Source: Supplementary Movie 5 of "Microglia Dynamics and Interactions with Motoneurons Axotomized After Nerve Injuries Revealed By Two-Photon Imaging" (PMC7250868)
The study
The authors cut one sciatic nerve in adult CX3CR1-GFP mice, prepare 350 µm living spinal cord slices days later, and use two-photon time-lapse imaging to compare ventral horn microglia on the injured and uninjured sides.

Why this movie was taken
It shows how process motility was measured. A single microglial cell (GFP, shown in white) was traced in 4D with the Imaris filament tracker. The matching figure legend calls it a control microglia; the movie caption does not state the condition. Thin lines are best-fit process trajectories toward the cell body; green dots mark process endings. A box with grid frames the volume. Stacks had 1.5 µm z-steps. The caption gives 40 min total at 35 s per frame, but the small printed clock seems to run from 0 to about 1 h over 120 frames (about 30 s each). The scale bar appears to read 5 µm. Playback 10 fps.

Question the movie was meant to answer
How do the individual processes and terminal branches of this cell change in length and position over time?

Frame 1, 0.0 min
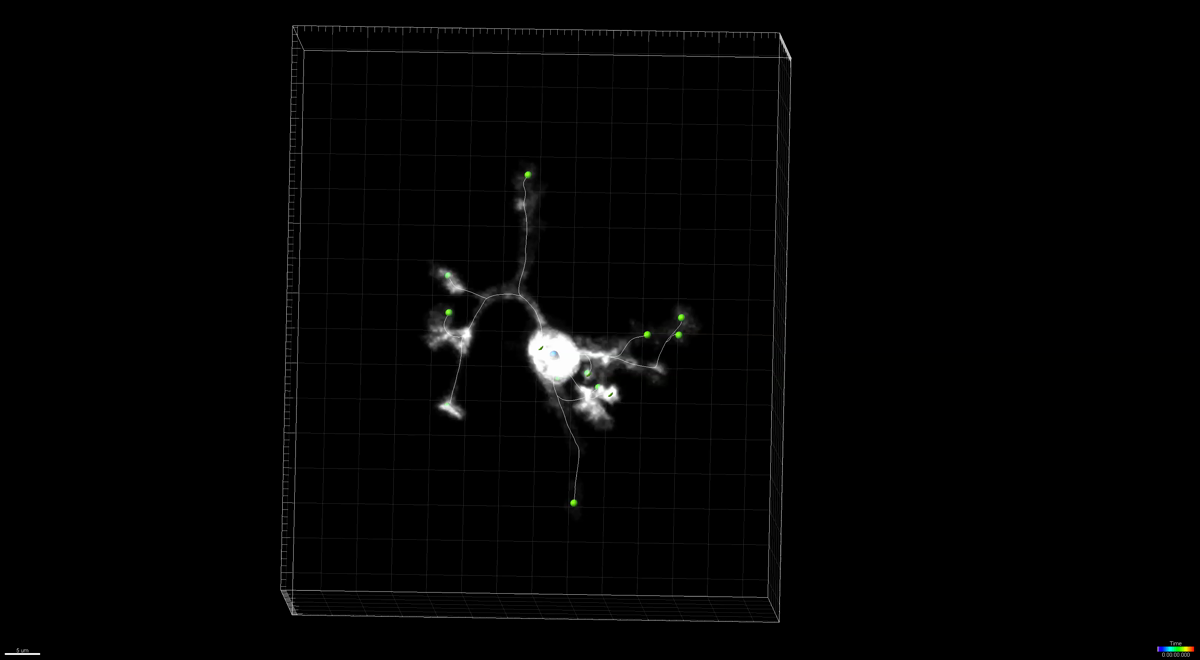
This is one microglial cell, a resident immune cell of the spinal cord, in a living ventral horn slice. GFP made from the CX3CR1 locus fills its cytoplasm, so signal reports where cell volume lies, not how active the cell is. In healthy tissue, microglia typically keep the soma in place while actin-driven processes extend and retract, sampling synapses, neuronal surfaces and extracellular fluid; ATP and ADP from damaged cells can direct those processes through P2Y12 receptors. Tracing each ending here tests how far this baseline remodeling goes in a cell the figure legend lists as control, though slicing is itself an injury.

At the start the cell is ramified. Its compact soma, roughly 7 µm across, sends out a few primary processes, one of which arches away and divides into a long branch and several shorter ones, reaching about 25 µm from the soma. Many endings broaden into ragged tufts brighter than their shafts, including a dense one beside the soma; these are probably actin-rich exploratory tips. Some shafts are so faint that the traced line bridges apparent gaps, probably because they hold too little GFP, so these are not evidence of severed branches. The arbor reaches in several directions, without obvious convergence on one target, but motility cannot be judged from one frame.

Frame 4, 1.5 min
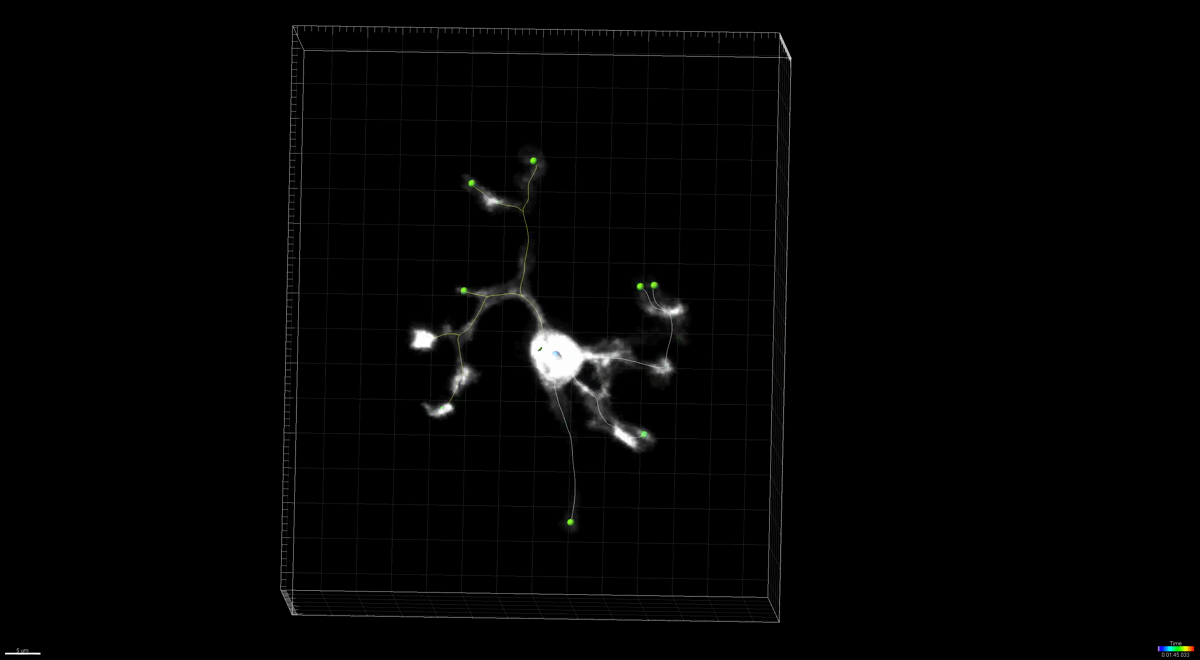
The cell is rebuilding its arbor tip by tip while the soma and the bases of its main processes stay put. On the longest branch, a small bulge along the shaft grows into a side branch of roughly 7 µm, mostly after the first frame step. The dense tuft beside the soma draws out into a stalk with a bright, elongated head, advancing about 5 µm in the 1 min 45 s shown by the clock, or near 3 µm/min.

Meanwhile a short neighbouring branch loses its tuft and shortens by a few micrometres, and the ending next to it condenses into a compact bulb. Because GFP fills the cytoplasm, the brighter heads probably reflect volume gathering there. Local actin assembly at some tips and disassembly at others would explain the opposite behaviours, which look more like surveillance than convergence on one target.

The thin process opposite the longest branch appears to collapse and regrow only in its trace; a faint distal patch persists, so tracking through dim GFP likely failed.

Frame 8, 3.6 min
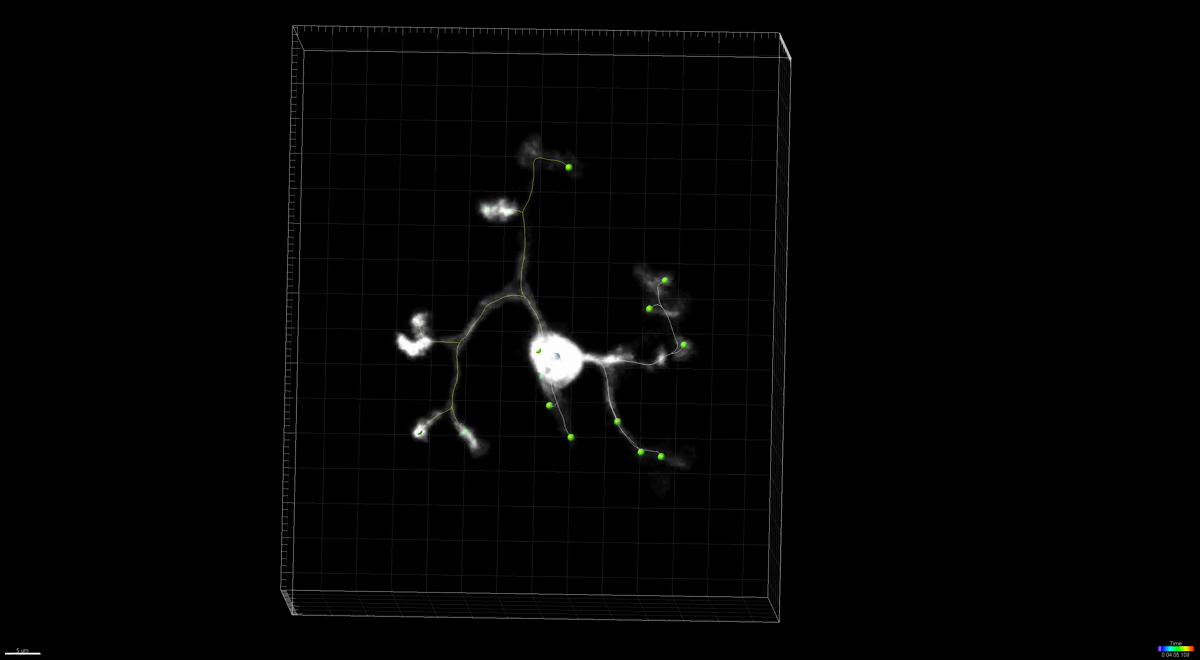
The microglial cell keeps its soma and main trunks fixed while its tips fork, collapse and redistribute volume. Below the arch, the single bent terminal splits into two arms midway through the interval, and both lengthen to roughly 6 µm. The compact bulb nearby opens into two lobes. Actin assembly focused at two sites within one tip could produce both forks.

The process beside the soma advances about another 5 µm in 2 min 20 s by the clock, slowing to near 2 µm/min. Its shaft becomes a continuous arc as its bright head dims, so the cytoplasm that filled the head has probably spread along the new length. Its direct link to the soma disappears, leaving it rooted on the neighbouring primary process.

Elsewhere, the stub on the arch retracts, and the recently grown side branch pulls back slightly into a bright tuft, so new growth is readily reversed. The opposite thin process loses about 9 µm of trace in one step, too abrupt to call retraction through such dim GFP.

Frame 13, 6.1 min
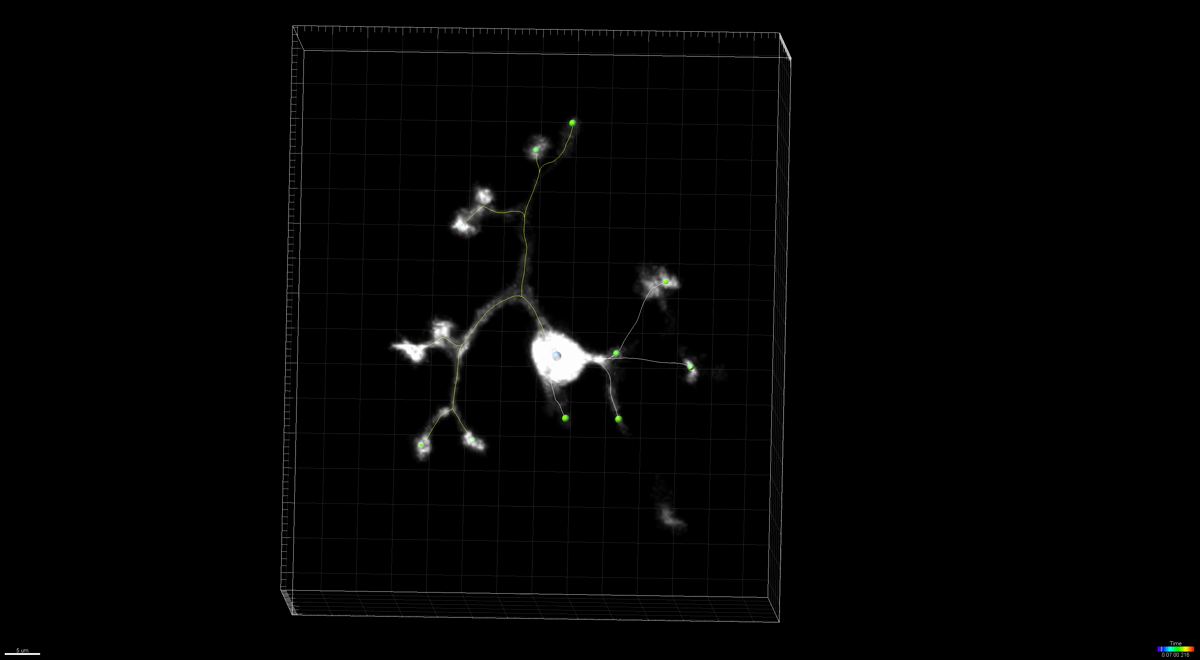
The microglial cell keeps reshaping its arched side while an arm on the opposite side thins out of detection, with the soma still fixed. On the arched primary process, the side branch that had pulled back regrows about 4 µm and its tuft splits into two lobes, while the long branch's terminal arm swings outward and advances about 6 µm. The nearby two-lobed tip also reorganizes, its smaller lobe ending as a knob closer to the arch. The fork below it barely changes length, so some new arms persist for minutes.

On the opposite side, the trace of the arm that had been advancing drops about 8 µm in one step. A faint shaft still reaches the arm's former end in that same step, and a faint untraced patch lies just beyond it throughout. The shaft has therefore probably become too thin to follow, and true retraction is not shown. The adjoining shaft also dims while its tips brighten into compact tufts, suggesting that cytoplasm gathers distally or the shaft leaves the sampled volume. Its rerouted trace is not evidence of new branching. The untraced patch later brightens and shifts, but its connection to this cell is uncertain.

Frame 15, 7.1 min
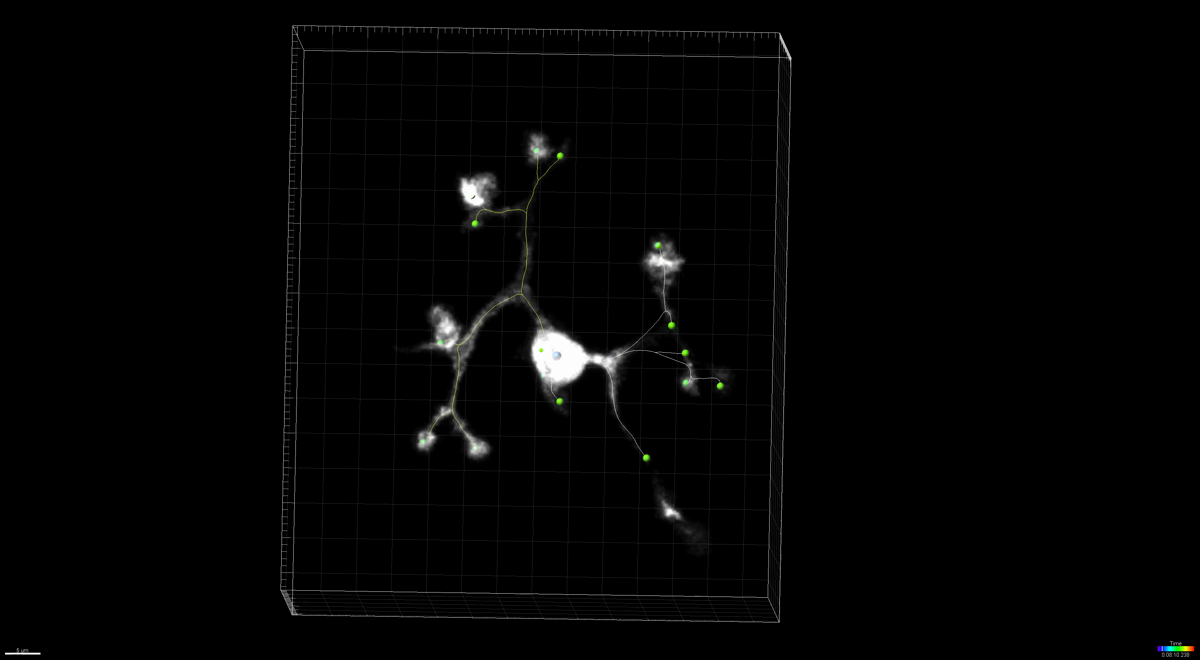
The microglial cell shifts cytoplasm between sister tips while its soma and trunks hold still. On the long branch, one lobe of the paired tip first becomes a faint ring, then nearly vanishes, as its partner swells into a tuft about 5 µm across. The arch's side branch does the same: its outer head dims and pulls in, leaving a thin thread, while the inner lobe opens into a cup and then lengthens about 4 µm. Sister tips probably compete locally for cytoplasm and actin. The cup could be a curled lamella or contact with a small target, but its shape alone does not show engulfment.

The lower fork barely changes. Opposite it, the bright tuft advances about 3 µm. Below that tuft, the arm's trace regains about 7 µm in one step, pointing toward the brightening, elongating distal patch. A jump that fast fits recovery of a thinned shaft better than growth, and the patch is probably that arm's head, though a gap remains. Extra endings traced through dim GFP nearby are not secure branches.

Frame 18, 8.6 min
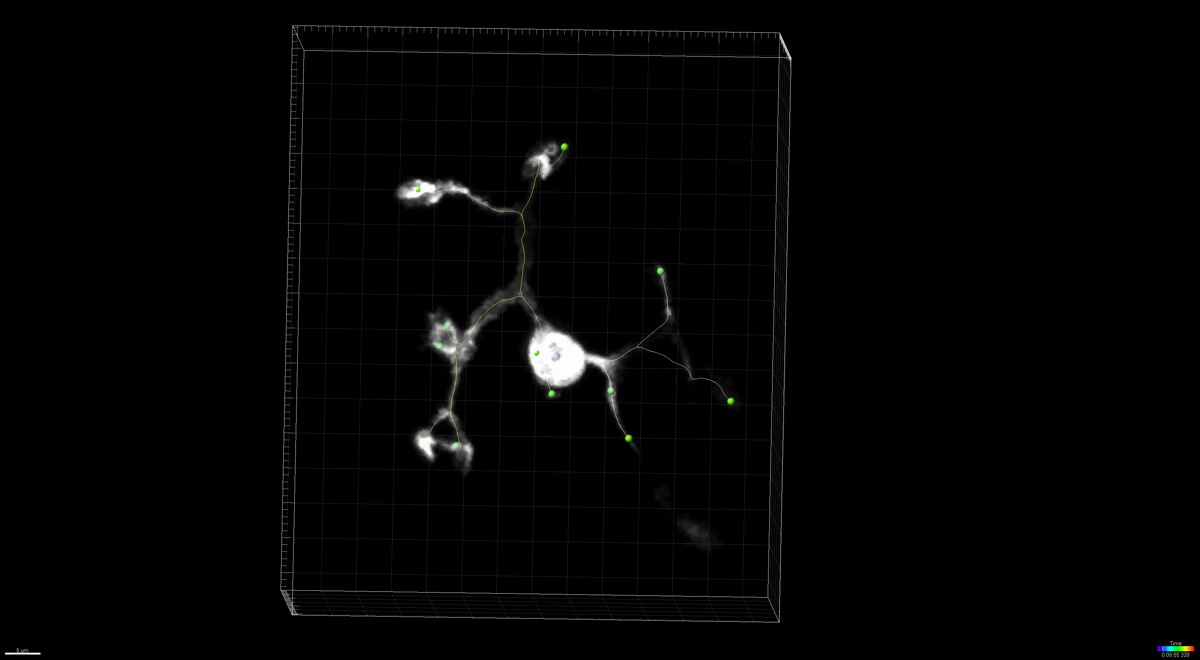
The microglial cell now extends on its arched side while its opposite arbor thins, with the soma fixed. The long branch's large tuft converts into a slender shaft with an elongated bright head. It starts slowly, then advances about 4 µm per frame step, gaining roughly 9 µm in the 1 min 45 s shown by the clock, near 5 µm/min overall. Actin-driven protrusion that draws on the tuft's stored membrane and cytoplasm would explain this burst. The neighbouring tip also brightens, then curls.

The arch's side branch loses its thin outer thread, and its cup becomes a ring about 3 µm across. The ring lasts over a minute, but a looped lamella remains as plausible as wrapping around an unlabelled target. The fork's arms appear bridged only now, possibly by overlap.

Opposite, the bright tuft collapses to a thin tip about 3–4 µm back. The distal patch fades as the shaft nearer the soma brightens, perhaps through cytoplasm flowing back, although loss from the sampled depth could also dim these tips. The trace joins that patch only once, so their link remains tentative.

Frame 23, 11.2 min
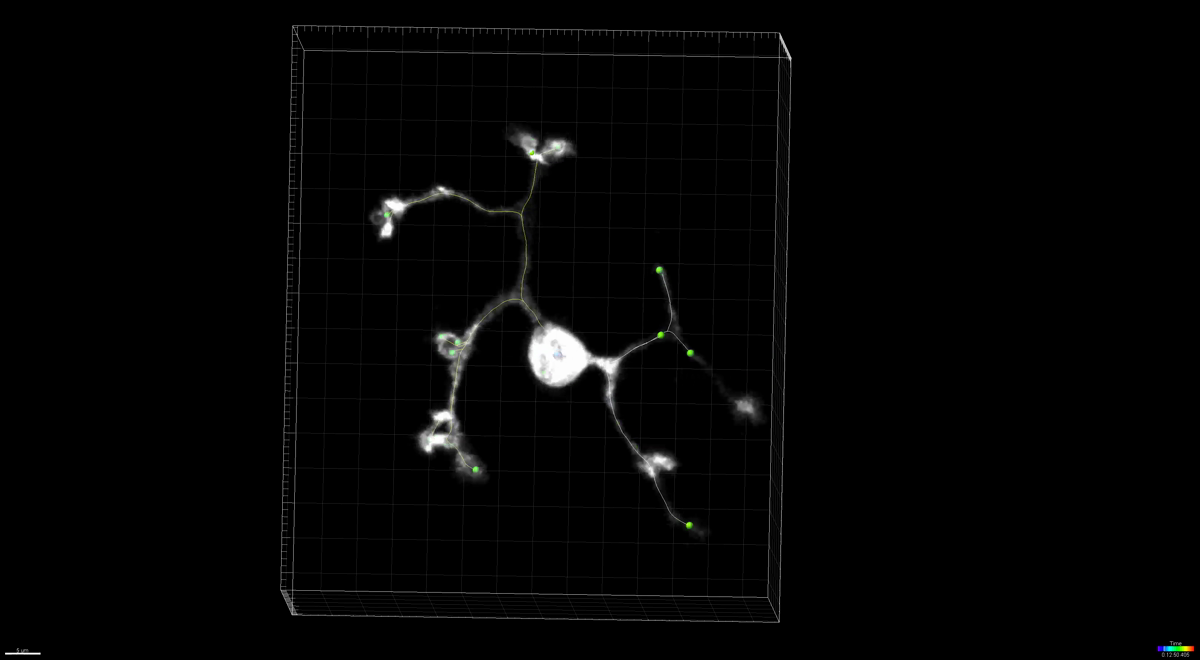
The microglial cell keeps remodeling on both sides, and its opposite arbor proves more extensive than its dim signal suggested. The lower arm's trace now reaches the distal patch at every step, and by the end GFP fills most of the shaft leading there. This makes the patch very likely this cell's own tip. Midway along the arm, a faint swelling grows into a bright side tuft. The other arm shows a faint thread toward a second distal tuft. Both arms brighten abruptly together in the last step, so they may have moved into the sampled depth as well as gained cytoplasm.

On the arched side, the long branch slows to a few micrometres in nearly 3 min, then its head bends and splits. The neighbouring tip compacts, then spreads into two lobes, and a bulb advances about 3 µm below the fork. Actin assembly probably shifts here from elongation to splitting.

The side branch's ring tightens but persists, favouring a stable loop or contact; engulfment remains unproven.

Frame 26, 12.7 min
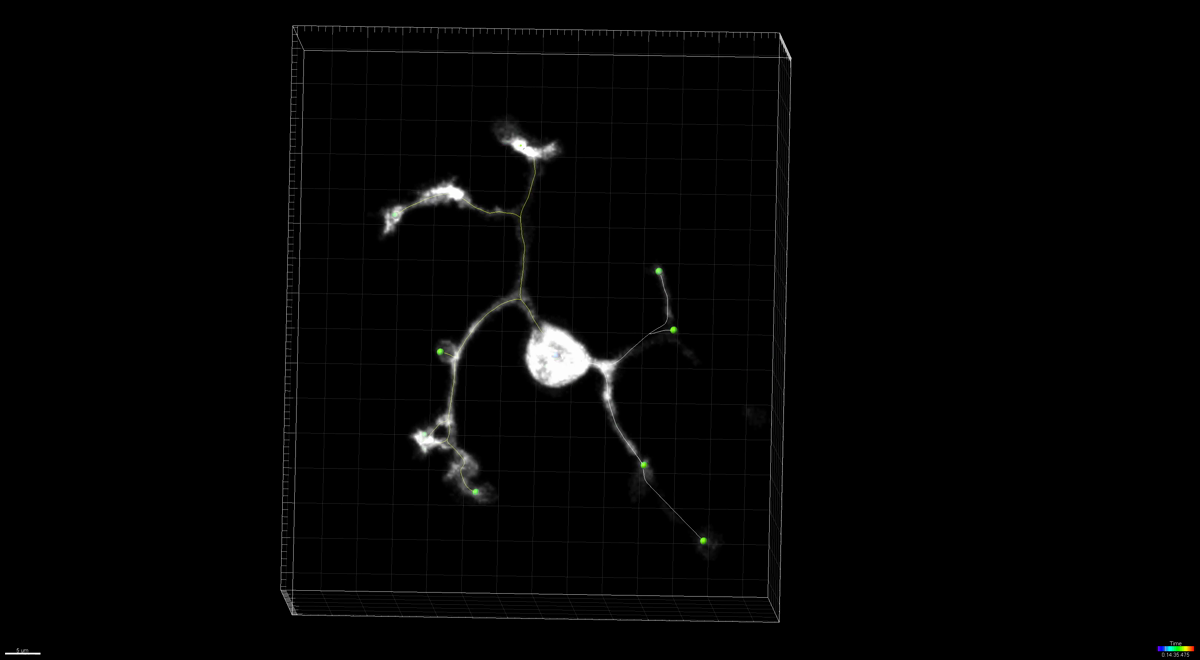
The microglial cell pulls volume back along one branch while pushing out elsewhere, with the soma and trunks still fixed. On the long branch, a small shaft swelling brightens over the first minute as the split head shrinks, then lengthens toward the tip. Cytoplasm has probably moved back from the head, perhaps as its actin scaffold disassembled, without the branch collapsing. Next to it, one lobe of the paired tip curls out quickly, then thickens and partly draws back, while its sister thins. Below the fork, the bulb first swells, then lengthens about 3 µm, repeating the tuft-to-stalk sequence. The side branch's ring dims and simplifies but persists.

Opposite, the new side tuft and the upper arm's distal tuft fade together, largely in the first step. This reversal of their joint brightening makes changing sampled depth more likely, so the side tuft's growth is less secure than I suggested. The brief trace linking those tufts crosses signal-free space and is not a new branch.

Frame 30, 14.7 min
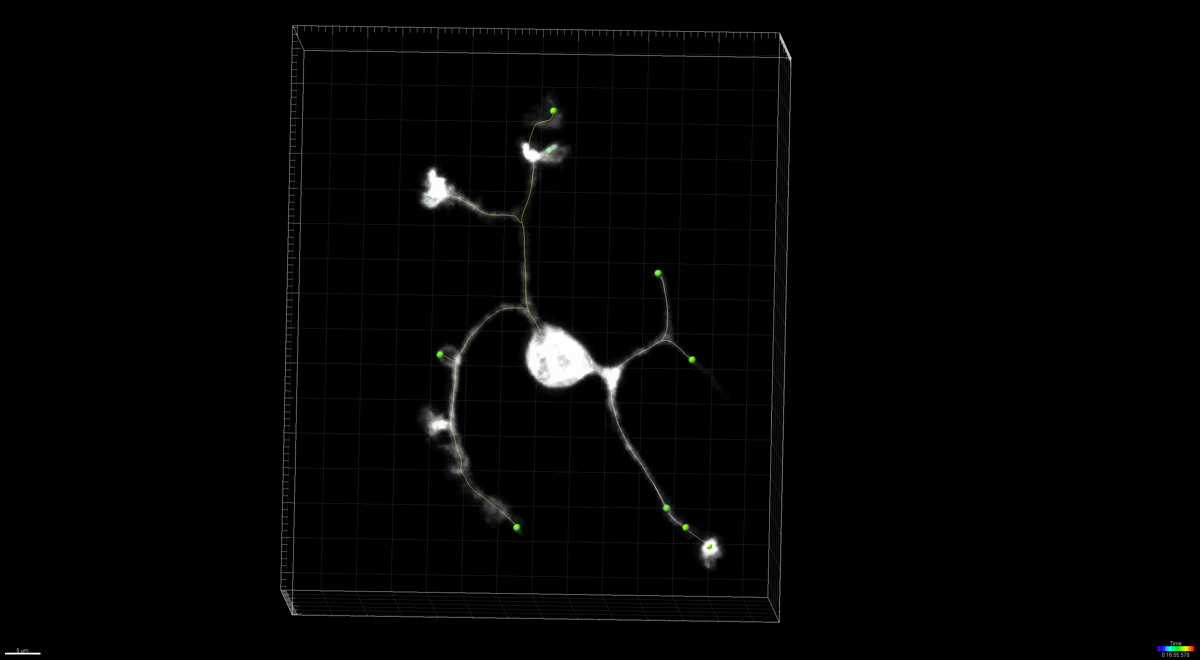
The microglial cell completes a reversal on its long branch: withdrawal begins inside the shaft and then takes the tip. The outer head thins while the shaft swelling takes over its volume; the ending then pulls back about 6 µm, nearly all in the first 70 s, and compacts into a bright two-lobed tuft. The inward flow of volume now looks like the start of retraction. Disassembly of distal actin, probably with contraction, would return cytoplasm this way.

Meanwhile the bulb below the fork draws out by about 5 µm, mostly in the second half, and its head dims as it lengthens. The fork's lower arm and bridge shrink to a dim strand beneath one short tuft, yet a dark gap stays enclosed, so the loop thins without clearly opening. The side branch's ring persists.

Opposite, both arms brighten together again, which fits changing sampled depth. GFP reappears along the lower arm's shaft, supporting its continuity, before its tip brightens into a compact tuft, probably by local filling. A faint patch beyond the paired tip is not yet a secure extension.

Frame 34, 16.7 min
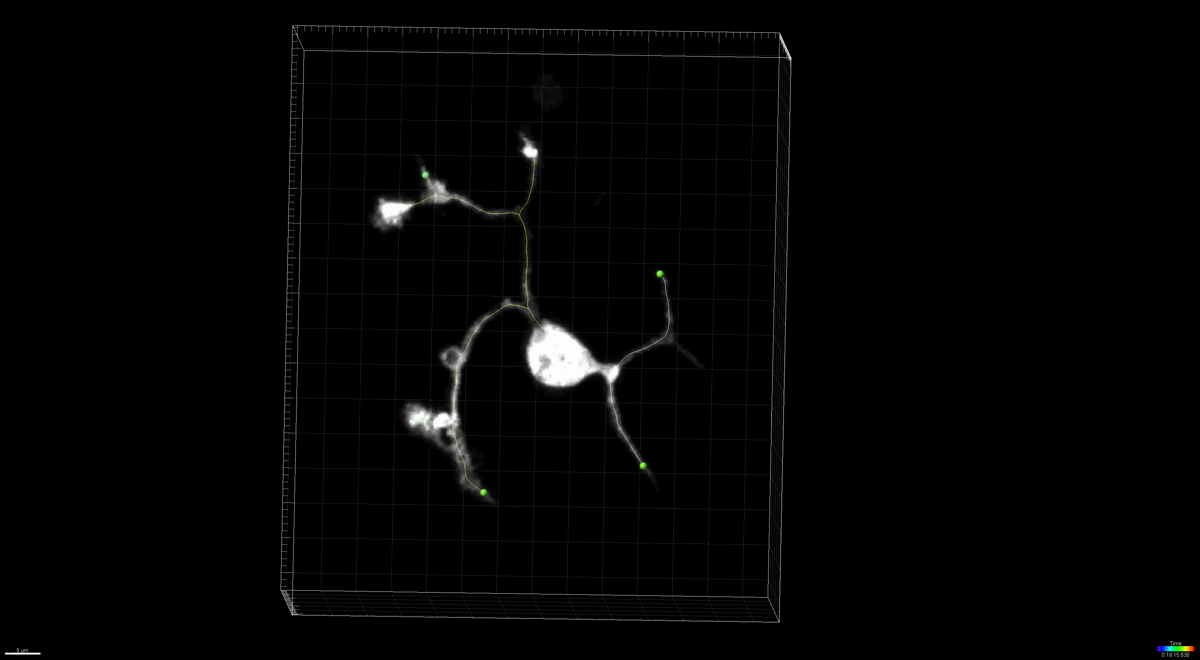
The microglial cell reverses again on its long branch, rebuilding the tip it had just withdrawn while the soma and trunks stay fixed. The two-lobed tuft first pushes out ragged lobes on one side, then stretches into a stalk whose bright head sits about 7 µm farther out, leaving a node and a thin spike behind. At about 3 µm/min, renewed actin protrusion, probably fed by stored tuft volume, can explain it. The paired tip instead loses a lobe and compacts; the faint patch beyond remains unconnected.

The process below the fork shortens by roughly 5 µm as its bulb disappears, while the fork's tuft lengthens and brightens. The small loop beside the tuft becomes bright and clear again, so this local structure outlasts the growth and loss of the tip below it. The side branch's ring persists.

Opposite, the lower arm's tuft gives way to a swelling nearer the soma, suggesting inward flow. That swelling then fades, and the last step drops about 14 µm of trace: too abrupt to call retraction rather than partial loss from sampled depth.

